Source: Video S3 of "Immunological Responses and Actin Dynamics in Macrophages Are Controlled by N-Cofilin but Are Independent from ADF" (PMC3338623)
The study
The authors delete n-cofilin, or its relative ADF, in mouse bone marrow cells, grow macrophages and dendritic cells from them, and test what each protein does in cell behaviour and immune functions. Both proteins help disassemble actin filaments.

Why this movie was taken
It belongs to the test of random migration in culture, and is paired with a movie of control macrophages (Video S2). The cells are bone marrow-derived macrophages from mice whose n-cofilin gene was deleted by Mx1-cre after one poly(I-C) injection. Such cultures can also contain cells that escaped deletion; nothing in the frames marks genotype. Cells were seeded on tissue culture-treated plastic 24 h before filming. Single panel, grey-scale transmitted light, no fluorescent marker. 37 °C, 5% CO2. The caption gives 8 h at 4 frames/min, but the file has only 100 frames (about 72 distinct), so the real time between frames is uncertain. No clock is printed; the scale bar at lower right has no stated length.

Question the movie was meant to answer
How do macrophages without n-cofilin behave over time, in their shape, their edges and their position?

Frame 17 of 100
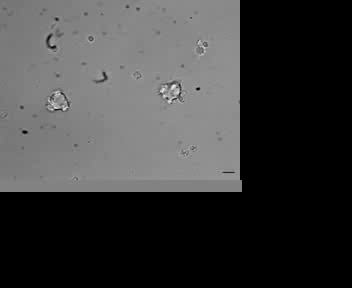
Bone marrow-derived macrophages crawl by building branched actin at one edge, gripping the plastic through adhesions and retracting the rear with myosin. The cycle depends on disassembly: n-cofilin severs older, ADP-bound filaments, returning monomers for new growth and keeping the cortex from becoming overloaded with actin. ADF does similar work and might partly cover the loss. This movie asks whether macrophages from n-cofilin-deleted marrow can still choose a front, remodel their edges and move when no attractant guides them.

Two large cells, probably the macrophages to follow, sit far apart, so contact with each other should not steer them. Both are compact and thick, with high-contrast bodies and lumpy, knobbed margins; neither has a broad, thin lamella or a drawn-out tail. The right-hand cell carries a small projection on its lower flank, which could be a ruffle, a bleb or a retraction remnant. So neither cell is clearly polarized, 24 h after seeding. That would fit an actin cortex that turns over poorly, but rounding from weak adhesion, stress or impending division could look similar, and either cell might have escaped deletion. The small, pale, granular bodies nearby are probably dead cells or fragments. One frame cannot show whether the knobs are active or the cells move.

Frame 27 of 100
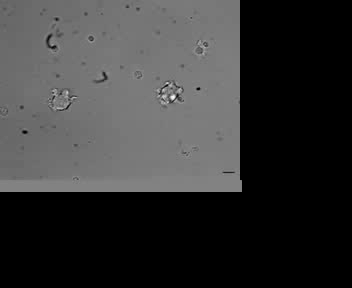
Both macrophages keep remodelling their edges, but neither turns that activity into travel. The left cell loses the knobs at its base, rounds up, then pushes out two new lobes on the opposite side and a thin lateral spike. The right cell passes from lumpy to nearly round and smooth, then sprouts projections again around much of its margin. Both bodies stay within a fraction of a cell diameter of where they were.

So the cortex is not frozen, which refines my earlier suggestion of poor turnover: filaments can still be assembled and reorganized, perhaps with ADF's help. What seems missing is a winning front, since protrusions arise on several sides and do not widen into a lamella. The rounded lobes could be myosin-driven blebs or thick ruffles; transmitted light cannot separate them. The right cell's lower projection persists throughout, so it is probably an anchored extension or attached debris. Weak adhesion or stress could also produce this restless, stationary behaviour.

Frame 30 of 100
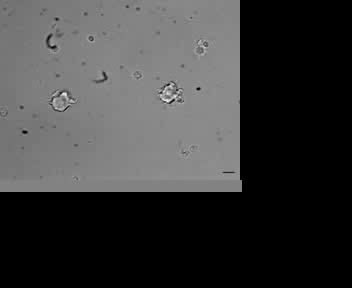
Both macrophages are now taking back protrusions rather than building on them, and neither changes position. The left cell's two rounded lobes outlast its lateral spike, which disappears while a thin one forms on the opposite flank. The lobes are then largely absorbed into a smoother, more compact body, while a broader, pointed projection stands where the first spike had been. The right cell first becomes knobbed around most of its margin, then tightens into a smaller core, with its largest knobs left beside the persistent lower projection.

The protrusive site thus switches sides before any front can mature and grip the plastic. Rounded lobes that are drawn back in would suit blebs, in which a new actin cortex forms under the bulged membrane and myosin contracts it, though folding ruffles remain possible. Other cells do not predict one direction for contractility: squamous carcinoma cells lacking both ADF and cofilin gain myosin-decorated fibres and tension [PMC4678118], whereas melanoma cells depleted of cofilin become softer and retract many blebs poorly [PMC8253594]. Excess contraction is therefore only a guess here, and weak adhesion would also let these edges collapse.

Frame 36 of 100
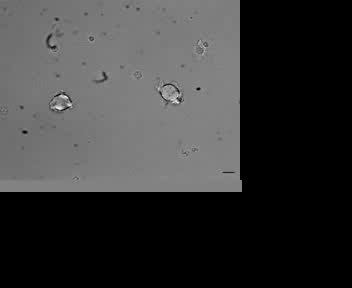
Both macrophages run through further rounds of protrusion and collapse, then end with nearly all their edges withdrawn and their bodies in place. The right cell bulges a rounded lobe on one flank, pulls out into an angular shape toward the opposite side, rounds up, raises a crown of projections along its top, and then becomes a smooth oval. The left cell twice reaches outward on its left side and loses the extension each time, finishing as a compact dome.

Each cell can therefore still start protrusions, but does not keep one long enough to pull the body forward. Since both cells rounded earlier and then sprouted again, this rounding probably belongs to the same cycle rather than division or death. The right cell keeps its lower projection and a newer thin strand beneath it, perhaps a retraction fibre. If so, some grip on the plastic survives, making wholesale loss of adhesion less likely. Excess myosin-driven contraction remains plausible but untested.

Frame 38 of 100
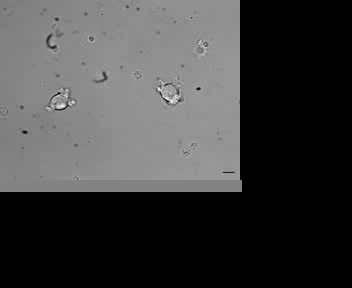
Both macrophages break out of the rounded state and protrude again, which supports reading that rounding as one phase of a repeating cycle rather than division or death. The left cell goes from a compact dome to a smooth core with three separate knobbed clusters, on its top, its right flank and its lower left. The right cell keeps its oval body but sends up a thin, branched extension beside a spiky corner, while its lower flank becomes thick and ruffled.

All this appears within one step between distinct images, so actin can still be assembled or the cortex breached quickly. Several sites fire together and neither body shifts, as expected if no single front suppresses its rivals. In migrating cells, cofilin helps confine and renew actin growth at one edge; its loss could probably leave these sites competing. The right cell's thin lower strand has gone, so it is weaker evidence for lasting grip than I suggested.

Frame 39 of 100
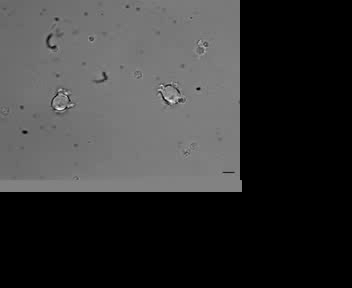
Both macrophages now prune the protrusions they had just raised, but unevenly, and neither body travels. The left cell withdraws its lower-left cluster completely and rounds up on that side, its right-hand knob thins to a short spike, and the top cluster survives. The right cell loses most of its tall, branched extension and its ruffled lower flank flattens, while the spiky upper-left corner persists as two short prongs opposite the lasting lower projection. Its body looks slightly drawn out between them.

The sites therefore have different lifetimes, so I would soften my picture of equal rivals: some outlast others, yet the survivors shrink or stay narrow instead of spreading into a lamella. Local adhesion could probably explain which ones last, with myosin pulling in the unanchored ones. Slow filament disassembly could also leave some actin-rich knobs standing after growth stops. Without an actin or adhesion marker, these remain guesses.

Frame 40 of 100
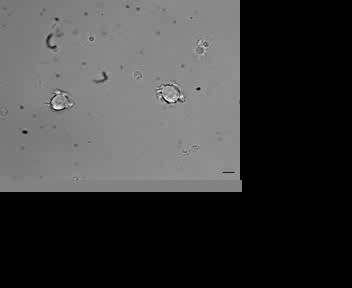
Both macrophages start new protrusions beside the ones that survived pruning, so activity spreads around the margin again instead of concentrating at a front. The left cell puts out a thin spike on its left flank, where the edge had been smooth, while its top cluster persists and its right-hand spike thickens into a knob. The right cell replaces its two prongs with a row of short, finger-like projections along its left flank. Its body rounds up, so the slight elongation I noted was not the start of lasting polarity. Neither body travels.

The narrow fingers look more like actin-bundle spikes or small ruffle folds than rounded blebs, so actin assembly probably contributes here, though retraction fibres could look similar. The right cell's lower projection changes from a dark knob to a brighter, tapered one. That could favour a living extension over attached debris, but a focus shift could also alter its contrast.

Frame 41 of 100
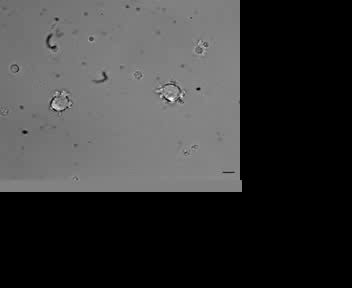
Both macrophages keep relocating their protrusions without moving their bodies. The left cell loses its left spike completely, so that protrusion lasted only briefly. Its top cluster broadens into two knobbed tufts, its right-hand knob breaks into smaller beads, and a tiny bump appears at its base. In the right cell, the row of fingers gives way to one tapered projection pointing outward from the same flank.

Gathering or merging of the fingers could produce that projection, as could loss of some and growth of one; the frames do not separate these. Either way, activity on that flank persists but stays narrow, with no lamella to pull the cell forward. The right cell's lower projection now shows a dark knob below a brighter fold. Because the pale fragments nearby also change contrast, a focus shift may contribute, and I would withdraw my leaning toward a living extension. The small round body newly seen above the left cell probably drifted or settled in.

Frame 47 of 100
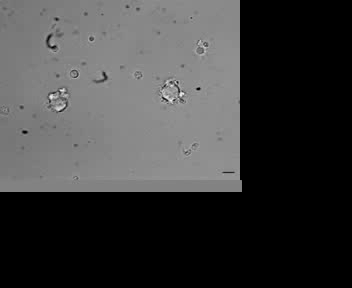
Both macrophages keep moving their protrusive activity around the margin, and neither body travels. The left cell swells a lobe at its lower right, becomes boxy with a second projection at its upper right, then absorbs the lower lobe and ends with large, rounded lobes bulging from its top above a smooth base. The right cell loses its tapered left projection, passes through a round, spiky stage with a pointed extension on its right, then pulls most of these in, leaving a knobbed crown on top. The swollen lobes on the left cell suit pressure-driven blebs better than its earlier spikes did, so contraction and actin growth probably both shape these edges.

The small round body drifts several of its own diameters past the left cell, confirming that it is loose, probably carried by the medium. The macrophages are not swept along with it, which suggests they still grip the plastic. Total detachment is therefore an unlikely reason for their immobility, though weak adhesion could still limit traction.

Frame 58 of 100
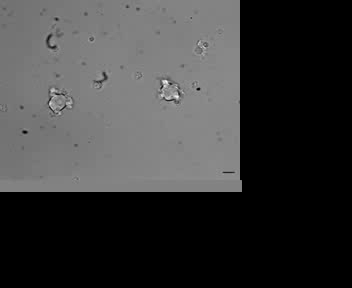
Both macrophages stay in the protrude-and-collapse cycle, and neither gains ground. The left cell first absorbs most of its top lobes, yet a protrusion near its upper right lasts through several rounds, joined for a time by a knob at its base. Projections then arise on opposite flanks, and the cell ends as a round core with separate clusters at its upper left, right and base. The right cell extends on nearly all sides, briefly becoming broad and angular, then pulls back to a compact core with a prominent upper-left projection and knobs opposite.

Opposed protrusions would pull against each other, so weak traction is probably not the only obstacle: without n-cofilin, poor filament turnover may keep one site from becoming a stable front. The round core amid active edges suggests that cortical tension still dominates.

The drifting round body settles between the two cells and stays there. A long-stationary pair of pale fragments does the reverse, last appearing more than half a cell diameter from its old place before it vanishes, so it was probably carried off rather than lost by focus alone. Both macrophages hold position meanwhile, consistent with their gripping the plastic.

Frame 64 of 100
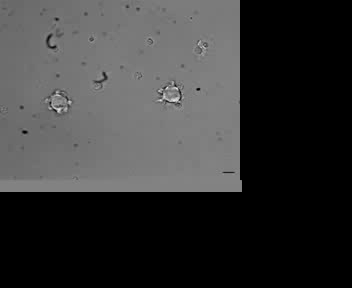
Both macrophages exchange a few blunt protrusions for many narrow ones around a rounder core, and neither gains ground. The right cell first spreads into a broad, angular shape with a thick knob on top and corners at its flanks. That knob simplifies to one lobe and is then absorbed as the body tightens, leaving thin spikes on its top and left side. The left cell briefly enlarges its upper-left lobe, then draws it in and ends with small knobs spaced around its margin.

Even the right cell's prominent upper-left projection thus fails to become a front. A spike remains where its lower-left corner had reached out, so some spikes could be retraction fibres, held by adhesions as myosin pulls the body in. The left-hand spikes then seem to lengthen slightly while the core's edge stays put, which suggests some new actin growth as well. This near-radial pattern fits the probable failure to confine protrusion to one side, although weak adhesion could contribute.

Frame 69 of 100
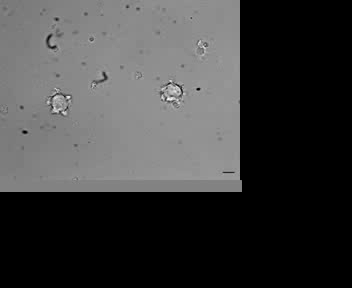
Both macrophages replace one ring of protrusions with another, and neither gains ground. The right cell first bristles with narrow spikes on opposite flanks, then carries shorter knobs around a smooth, round core. It ends with the long left-hand spikes gone and a broader, rougher body, with thick folds along its lower left. The apparent lengthening of those spikes therefore did not lead to spreading. The left cell gathers tufts at its top and lower right, turns boxy, then rounds into a core with separate knobs at its top, flanks and both lower corners.

The right cell's core probably broadens by taking up the bases of its protrusions or folding membrane over itself, rather than by forming a lamella, since no thin sheet appears. Some of its new roughness may come from sharper focus, because fixed fragments sharpen in the same step. Actin assembly and contraction thus still reshape the cortex, but no site stays dominant. Poor filament recycling without n-cofilin could explain this, though weak traction remains possible. The right cell's lower projection now shows a rounded, dark-rimmed body; fragments are drifting past this cell at the time, which makes attached debris more plausible there.

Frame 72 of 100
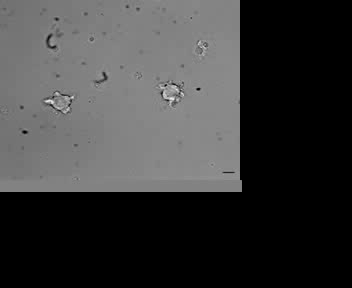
The left macrophage now sustains one protrusion through several steps instead of dropping it at once, but it still does not travel. The small knob on its left flank swells into a rounded lobe, becomes a corner, then draws out into a long, tapered projection. Meanwhile a faint lower-left tuft comes and goes, and the core changes from round to angular, stretched between this projection and those at its top, upper right and lower right. Tension between anchored corners could produce that shape, so some probably grip the plastic. The long projection stays narrow and opposed by the others, and the core does not follow it.

The right macrophage tightens its rough body, then extends an upper-left projection that persists, with knobs still on the opposite flank. Its dark-rimmed lower body is no longer distinct and a tapered projection stands nearby. Fixed fragments lose some contrast over the same steps, so focus may hide the body, and attached debris is neither supported nor excluded. Both cells can thus favour a site briefly, without making a lamella. Poor actin recycling remains a plausible reason, but weak traction is not excluded.

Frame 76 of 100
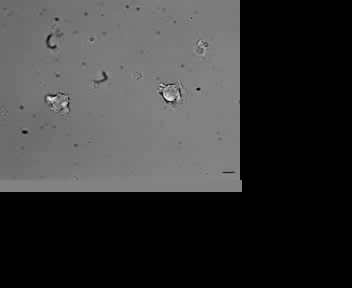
The left macrophage briefly gets down to one dominant protrusion, yet still does not crawl. Its left projection thickens from a taper into a blunt lobe while the other corners are drawn in, leaving a smooth, round core with a single process. The lobe then shortens back toward the body, and a new projection appears at the lower right. I should therefore soften my claim that rivals are never suppressed: here one site wins, but only for a single step.

Opposing protrusions may not be the whole explanation, because the core does not follow even when they are gone, although one step is a short test of traction. The lobe is thick and rounded, so it probably grips the plastic poorly. Poor actin recycling without n-cofilin could keep it from flattening into a lamella, though weak adhesion would look similar.

The right macrophage bristles on several sides, then tightens to a smooth core with short left projections and a thin strand at its upper right, perhaps a retraction fibre. Its lower projection is no longer distinct. Fixed fragments also look softer, so this could be focus as easily as retraction of a cell extension.

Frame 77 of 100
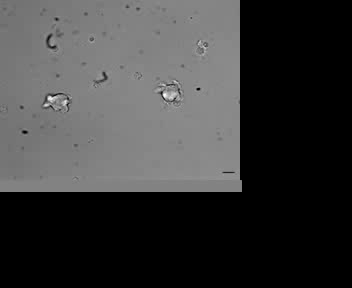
Both macrophages protrude again, each most strongly on its left side, while their cores stay in place. The left cell's shortened lobe becomes a forked pair, with a second blunt tip reaching outward below the first, so that site was renewed rather than abandoned. The lower-right projection persists opposite it, which again sets up competing sites.

The right cell replaces its short left projections with one broader, paler process. Its lower contrast could mean that it is thinner than the usual knobs, and so a small step toward a lamella, though it could also be lifted out of focus. The upper-right strand now arches over the core's shoulder. A taut retraction fibre should stay straight, so I would now favour a membrane fold or ruffle. A faint rounded outline appears at the lower right, but focus could account for it.

Actin assembly thus probably still restarts readily without n-cofilin, if these cells lack it; what has not followed is spreading or forward pull.

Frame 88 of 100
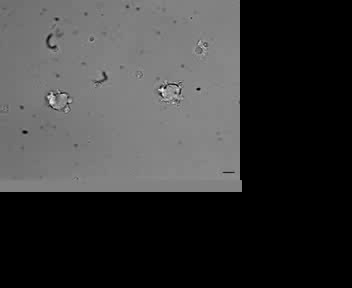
The left macrophage first keeps its left side as the main protrusive side, then abandons it and briefly stretches, but the new axis collapses before it can crawl. Its forked left process shrinks to one small tip on an otherwise smooth, round core and stays so for several steps, then gives way to parallel fingers on the same side. This is its most lasting asymmetry so far, yet the core does not advance, which weakens my idea that rival protrusions alone hold it back. Within one step, the cell then becomes a wedge with a large upper-right lobe and a long lower-right extension. That extension is soon withdrawn, leaving the core drawn out between left and right projections, then round again with knobs on several sides. The stretched core suggests that tension reaches the cell body, probably through partly anchored ends, yet rapid retraction yields no net travel.

The right macrophage loses its pale left process as short knobs replace it, so my possible step toward a lamella did not develop. It becomes star-shaped with spikes all around, then tightens to a squarer core with a left knob and smaller projections elsewhere.

Both cells can thus reorient their cortex quickly but not turn a favoured side into movement. Poor filament recycling without n-cofilin could explain this, as could weak traction.

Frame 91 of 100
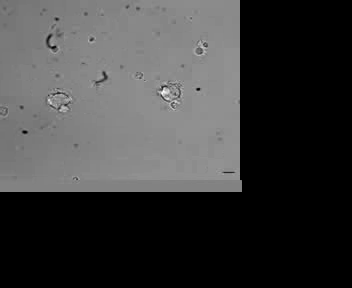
The right macrophage commits briefly to one dominant protrusion and then takes it back, so another possible front fails without moving the body. Its other knobs and lower ruffles clear from a smooth core as its left knob extends into a thick process. One step later that process has shortened to a stub, leaving a bright bulge over the left half of the core, while fine folds rise along its top and upper right. Myosin probably pulls the poorly anchored process inward as actin restarts elsewhere; slow filament recycling or weak grip could each prevent it from spreading.

The left macrophage trades separate knobs for short right-hand fingers, then settles into a broad oval core with one lower-right lobe and a fringed top. Its whole outline covers no more plastic than before, so the core probably broadens by taking up its protrusions, not by spreading.

A dark-rimmed body reappears beneath the right cell just as fixed fragments elsewhere sharpen abruptly. Focus therefore probably hid it and may also make this cell's core look smoother. That weakens my retractable-extension reading and favours an attached fragment, although recent arrival is possible; no engulfment is visible.

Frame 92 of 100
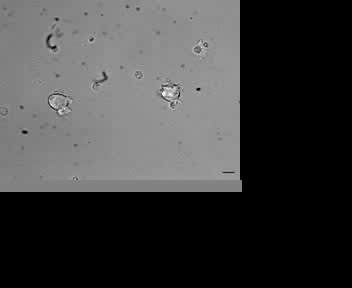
The left macrophage gathers its protrusions on one side, a brief asymmetry that still does not become crawling. Its broad oval draws in to a rounder core with a smooth left margin and little left of the top fringe. The lower-right lobe persists but breaks into a knobbed cluster, and small knobs remain on the right flank. The widening I noted earlier was therefore transient, as contraction by myosin would explain. The smooth side could resemble a rear, but the opposite side makes thick knobs rather than a lamella, and the core does not advance toward them.

The right macrophage's left stub shrinks further while its top margin flattens between two corners, with folds still above it. The bright area now covers most of the core, so it probably reflects a thicker or folded upper surface rather than a discrete bulge, although focus may contribute. Both cells still reshape their cortex within one step; poor filament recycling or weak traction could each keep that from producing travel.

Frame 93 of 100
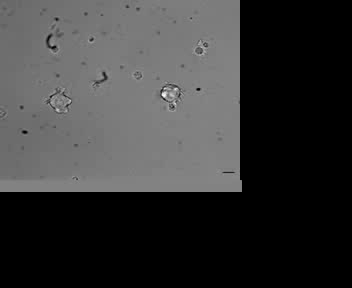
The two macrophages move in opposite directions through the cycle, the left re-protruding while the right rounds up, and neither travels. The left cell's lower-right lobe is largely absorbed into its base. A spiky cluster appears on the left margin, which had been smooth, the top fringe gathers into a tuft, and a corner sharpens on the right flank. My comparison of that smooth side to a rear therefore fails, because it protrudes again within one step. The angular outline, with edges drawn in between the corners, suggests cortical tension pulling against a few partly anchored points.

The right cell loses its top corners and folds and closes into a nearly circular core, as a contracting cortex would. Fine, roughly parallel hairs stand on its right flank; these could be retraction fibres or short actin spikes. The body beneath it is now rounder and granular like the loose fragments, favouring an attached fragment, with no sign of uptake.

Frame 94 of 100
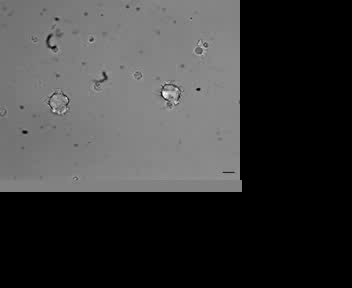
Both macrophages return to a round core ringed by short projections, so neither turns its last asymmetry into a front or travels. The left cell takes back the sharp right-hand corner and most of its left spiky cluster, and its top tuft shrinks. Its drawn-in edges fill out as those points are lost, as expected if weakly held corners release and cortical tension rounds the cell. Small knobs remain, mainly around its base.

The right cell keeps its round core but raises short prongs at its upper left, faint hairs on its left flank and a thicker fold at its lower right. Because the left edge has not pulled inward, these new hairs are more likely actin spikes than retraction fibres, unless focus has revealed older ones. The granular body beneath now sits closer to the core, at a less distinct margin. The cell could be drawing it in or folding membrane around it, but no enclosing cup is visible.

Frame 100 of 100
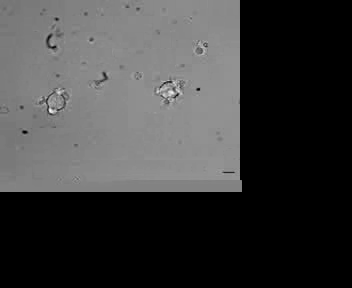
Both macrophages briefly stretch along one axis, then shorten again and end with several protrusions and no net travel. The left cell lengthens from its round state, tapering at the top while a rounded lobe swells at its base, then its core rounds up with the basal lobe drawn closer. The right cell becomes an oval with a pronged right end and a left knob, then contracts into an angular core. Axial tension therefore forms, but both poles of the axis protrude and neither acts as a retracting rear.

Loose fragments now gather beside both cells. A grey, granular body first stands just off the left cell's left flank, then looks larger and more clumped without the bright swelling of a lobe, so it is probably debris rather than a new protrusion. A granular tuft at the right cell's upper right may likewise be a fragment, since one had been drifting toward that side, though a ruffle is possible. The body beneath the right cell stays outside it, so I would drop the suggestion that it was being drawn in.

To the end, these cells remodel their edges vigorously but form no lasting lamella. Poor filament recycling without n-cofilin probably contributes, but this movie alone cannot exclude weak traction or establish either cell's genotype.

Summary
Macrophages crawl when branched actin pushes one edge forward, adhesions grip the plastic and myosin draws up the rear. n-Cofilin keeps this going by severing old filaments and recycling monomers; ADF can do similar work. Times are given as frames, because the real interval is uncertain.

At frame 17 both cells were compact, knobbed and without a lamella. From frames 27 to 41 they repeatedly raised and withdrew lobes and spikes, rounding up around frame 36 and protruding again by 38. At frame 64 both had rounder cores ringed by short projections. From about frame 70 to 82 the left cell protruded mainly from its left side, with a single process at 74 and again at 78–80, but the core did not follow. The right cell extended one thick process at frame 90 and had withdrawn most of it by 91. Both cells rounded again by frame 94, stretched briefly, and at frame 100 still lay about a tenth of a cell diameter from their starting positions. Actin assembly and contraction therefore probably continued throughout, while stable polarity and traction did not follow.

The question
These macrophages stay compact, remodel their edges almost continuously and go nowhere: neither body strayed more than about a fifth of its own diameter. Protrusions arise on several sides, remain thick or narrow, and are withdrawn; none becomes a lasting lamella, and no sustained rear forms. Frames 17, 39, 64, 88 and 100 show the changing edges and nearly fixed positions, and frames 70–82 show the closest approach to a front.

In the control movie (Video S2), many cells are flat and pale, some spindle-shaped with drawn-out tails, and they rearrange across the field. One tailed cell appears to shift by about a cell diameter between successive images (frames 29–30). The contrast supports a defect in spreading and travel, but control cells crowd around a large clump whereas these two are isolated. The movie answers the descriptive question clearly for two cells, but only partly for n-cofilin: genotype is unmarked, and weak adhesion or stress could look similar. Without a reliable clock, it gives no speeds or protrusion lifetimes.

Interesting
1. One side can win for several steps (frames 70–82), yet the core does not follow. Polarity may start without n-cofilin but fail to couple to traction. The observation is fairly secure; the mechanism is a guess. It need not hold for all cells: mammary tumour cells with little cofilin adhere more strongly, migrate faster and keep lamellipodia out longer [PMC3850953]. Image LifeAct and paxillin with traction-force microscopy, and test rescue with wild-type or severing-deficient n-cofilin.

2. Rounded lobes (frames 47, 84) and narrow spikes (frames 40, 64) alternate in the same cells, which also round repeatedly without dividing. A control cell that divides instead stays smoothly round for many frames first. In Video S1, two mutant cells labelled with LifeAct are rounded, with F-actin concentrated in the cortex and short, mobile projections, while the control is spread and ruffling; so at least some mutant projections contain actin. Excess contractility could add blebs, but cofilin loss raises tension in some cells and lowers stiffness in others [PMC4678118, PMC8253594]. Confidence is moderate for the two shapes and low for their cause. Image membrane and F-actin together, then inhibit myosin II, ROCK or Arp2/3 separately.

3. A granular body, probably a fragment, is clear beneath the right cell from frame 90, and another stands beside the left cell from about 95. Focus may have hidden the first earlier. Neither is visibly taken up, and no cup appears. Phagocytic cup formation might be impaired, the bodies may carry no "eat-me" signal, or the time may be too short; confidence is low. Offer labelled apoptotic cells and IgG-coated beads to genotyped cells, scoring binding and uptake separately.

